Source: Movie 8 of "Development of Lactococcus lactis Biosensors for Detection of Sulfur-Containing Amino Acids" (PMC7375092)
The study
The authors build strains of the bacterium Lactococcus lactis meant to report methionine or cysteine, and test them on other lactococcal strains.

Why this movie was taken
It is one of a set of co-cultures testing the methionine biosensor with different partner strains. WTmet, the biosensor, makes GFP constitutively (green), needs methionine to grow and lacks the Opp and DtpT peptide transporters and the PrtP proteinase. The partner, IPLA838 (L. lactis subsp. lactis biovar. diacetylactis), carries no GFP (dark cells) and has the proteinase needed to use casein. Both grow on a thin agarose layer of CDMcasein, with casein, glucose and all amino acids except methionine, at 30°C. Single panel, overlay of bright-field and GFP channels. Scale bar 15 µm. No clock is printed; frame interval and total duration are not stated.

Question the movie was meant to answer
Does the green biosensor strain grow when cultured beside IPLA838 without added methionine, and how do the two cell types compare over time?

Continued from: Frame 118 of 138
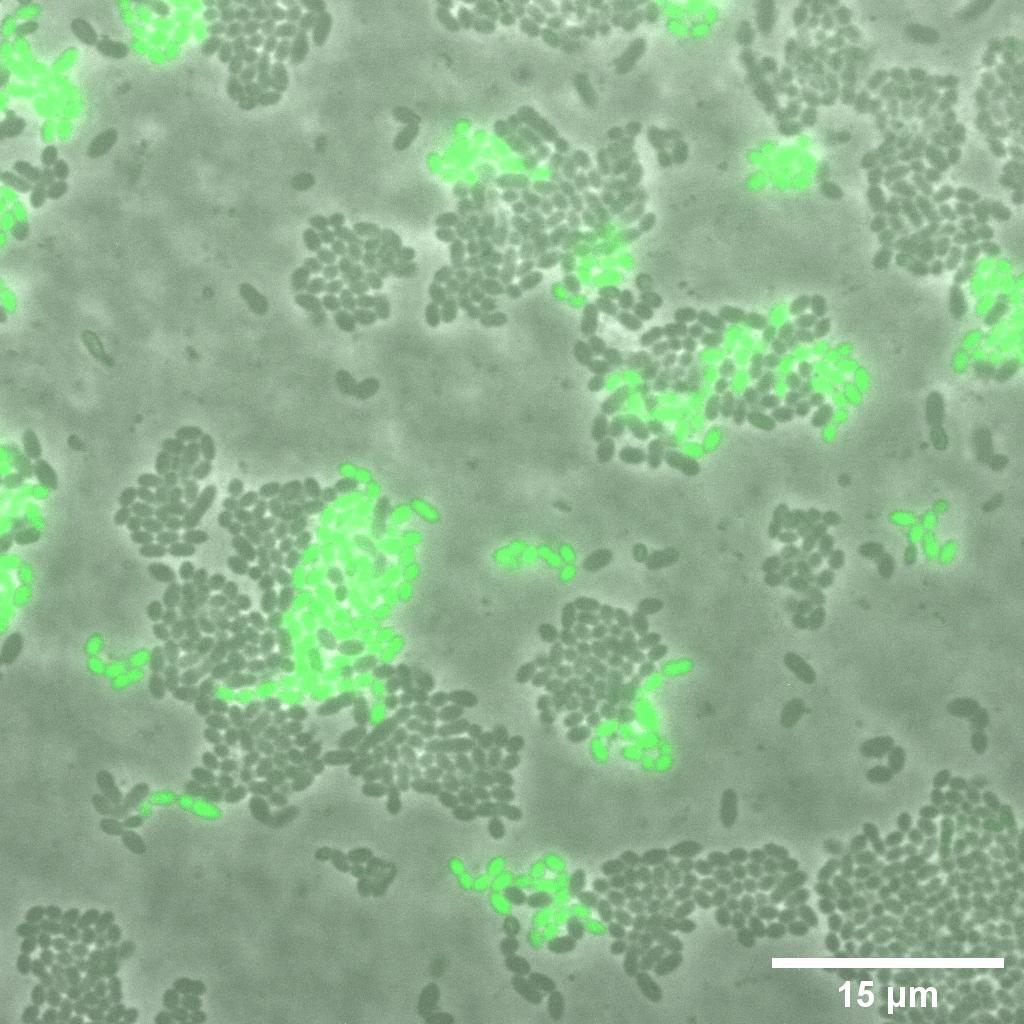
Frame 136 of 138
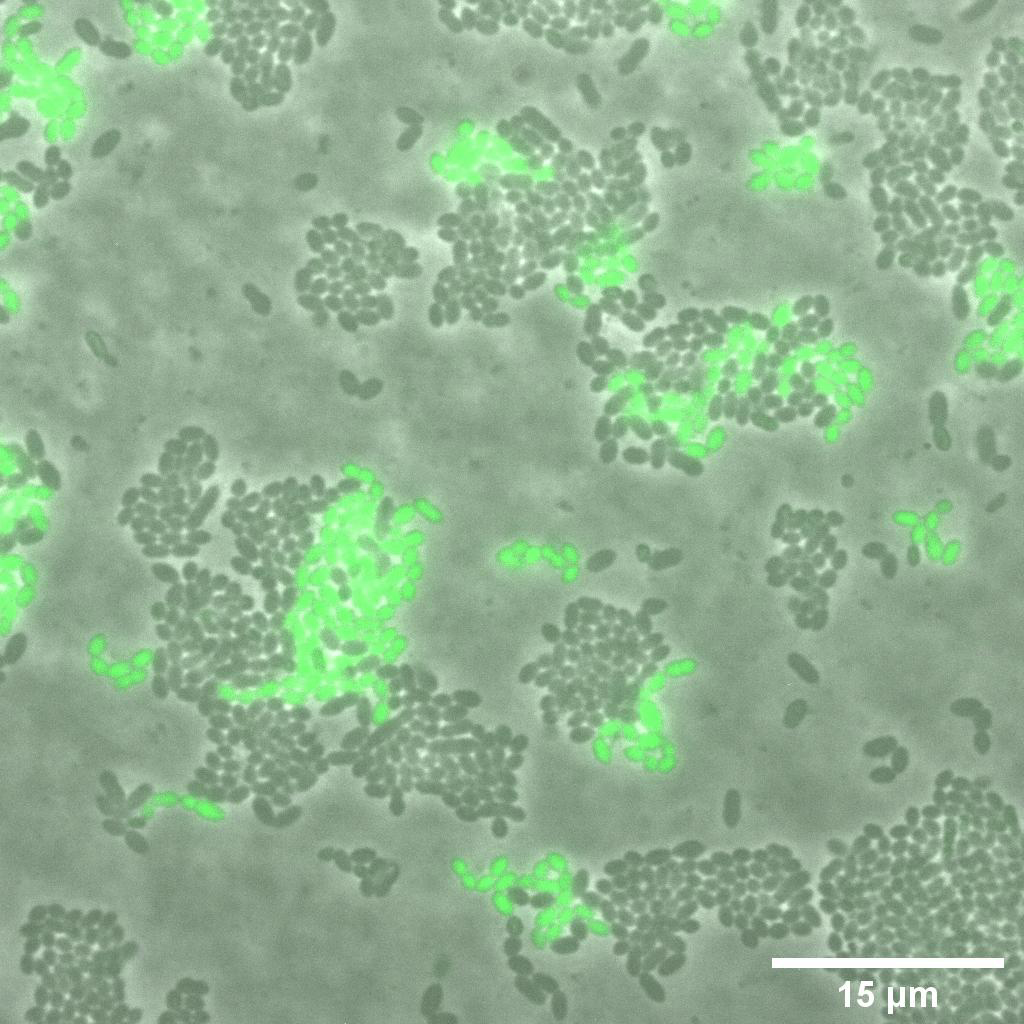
Almost nothing grew or divided over this interval, so the stationary-like state holds to almost the end of the movie. IPLA838 microcolonies, undivided founders and WTmet patches keep their cell arrangements apart from a common drift. The small exception is the margin of the largest IPLA838 microcolony, where early in the interval an elongated cell resolved into two daughters that folded apart and its neighbours shifted, so a few IPLA838 cells could still finish a division. The dim WTmet body in the small branched cluster has neither regained GFP nor disappeared, which fits a ruptured cell whose wall still holds its shape. I see no clear new loss.

WTmet's GFP dims a little further in all its patches while cell shapes persist, again favouring bleaching or acid quenching over lysis.

Overall, WTmet did grow beside IPLA838 without added methionine, to about four to five times its starting area. It did so later than IPLA838, after a near stall, and stayed the minority. Its late divisions, both touching and apart from IPLA838, suggest limited methionine leakage from the partner. Without WTmet grown alone, this movie cannot exclude carried-over methionine or release from dead cells.

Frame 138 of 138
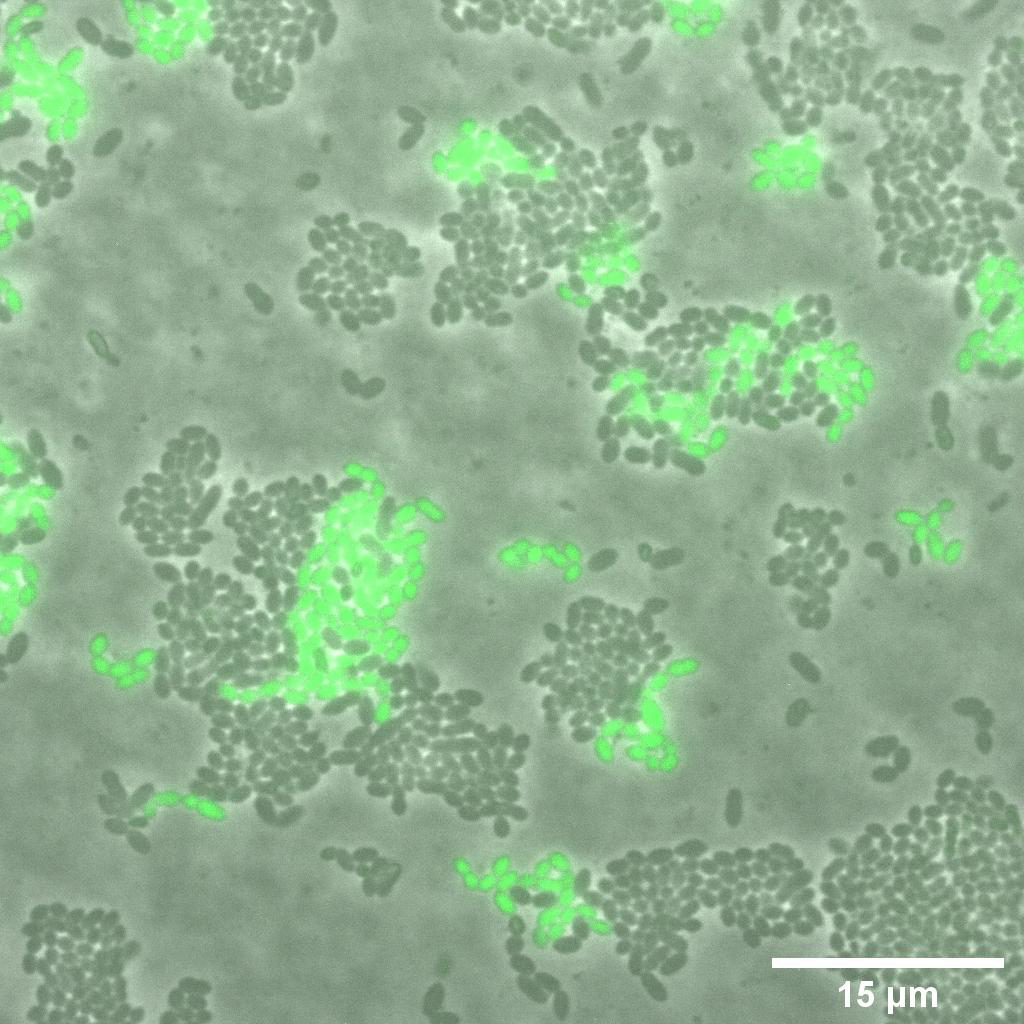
Both strains stay in their stationary-like state to the last frame: the IPLA838 microcolonies and WTmet patches keep the same cells in the same arrangement apart from a small shared drift. An interval this short could not reveal very slow growth, but it agrees with the much longer plateau before it.

WTmet cells keep their outlines and GFP, and the dim body in the branched cluster is unchanged, so most WTmet cells probably remain intact, although retained GFP does not prove they are alive. Undivided IPLA838 founders are unchanged too. One of them looks pale and hollow inside, but it has looked so since the agarose brightened, so it shows no new loss of contents.

The plateau's cause stays open: the movie cannot separate acid or glucose exhaustion from an exhausted methionine supply, which adding methionine or buffering the medium could test.

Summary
IPLA838 has the proteinase to cut casein into peptides. WTmet cannot digest casein and lacks the Opp and DtpT peptide transporters, so its growth should depend mainly on free methionine, although most L. lactis strains also carry a Dpp peptide transporter [PMC2827410]. Both strains began as sparse cells and short chains (frame 1). WTmet gained about one division early, which carried-over methionine might explain, then nearly stalled until about frame 33, while some IPLA838 founders built microcolonies of about twenty cells or more by frame 37. WTmet then resumed growth among IPLA838 cells and apart from them: it kept pace with IPLA838 from frame 37 to 55 and outpaced it from 55 to 83, which fits a small diffusible supply. Most IPLA838 microcolonies had nearly stopped by 83 and WTmet by 96. From then to frame 138 both held a plateau, apart from slow creep at the edge of the largest IPLA838 microcolony. A shared limit such as acid or glucose exhaustion is likely, although methionine shortage could also hold WTmet back. GFP dimmed while most cells kept their shape, so bleaching or acid quenching is likelier than widespread lysis.

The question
Yes, WTmet grew beside IPLA838 without added methionine, to about four to five times its starting area. IPLA838 also gained about fivefold overall, because its fast microcolonies are averaged with many founders that barely divided. WTmet's share of the cell area fell from about a quarter to a fifth by frame 37, then recovered to about a quarter by frame 83; IPLA838 stayed the majority.

The movie therefore answers the growth and comparison question clearly, but its cause only partly. Other movies of this study help: beside SK11 or the PrtP+ wild type, WTmet made roughly one division and then stayed sparse, whereas beside WW4 or NCDO176 it built large clusters. The late growth thus depends on the partner, which argues against carry-over alone, although SK11 and the PrtP+ strain also filled the agarose sooner. WTmet alone, a proteinase-negative partner or a methionine measurement would settle it. Constitutive GFP identifies WTmet; its brightness does not measure methionine.

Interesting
The agarose turned bright and mottled between about frames 61 and 85, just as growth ended. The same brightening appears in the four other casein co-cultures examined, earlier where the partner grew faster, but not in a casein-free movie, which however held far fewer cells. Acid-driven casein aggregation is a plausible guess and would point to acid as the shared limit. A pH dye, extra buffer or a casein-free co-culture at the same density would test it.

IPLA838 founders differ sharply: some form microcolonies of dozens of cells while others stay single or paired to frame 138. I am confident of the difference, but not its cause. Long lag, damage or loss of a proteinase plasmid are possible. Viability staining, a plasmid reporter and regrowth in fresh medium would separate them.

One WTmet cell in the branched cluster lost its GFP between frames 96 and 118 while its neighbours stayed bright; GFP overexposure in between hides the moment. Rupture is probable; autolysin or prophage activity is a guess. Propidium iodide imaging plus autolysin or prophage deletions would test this.

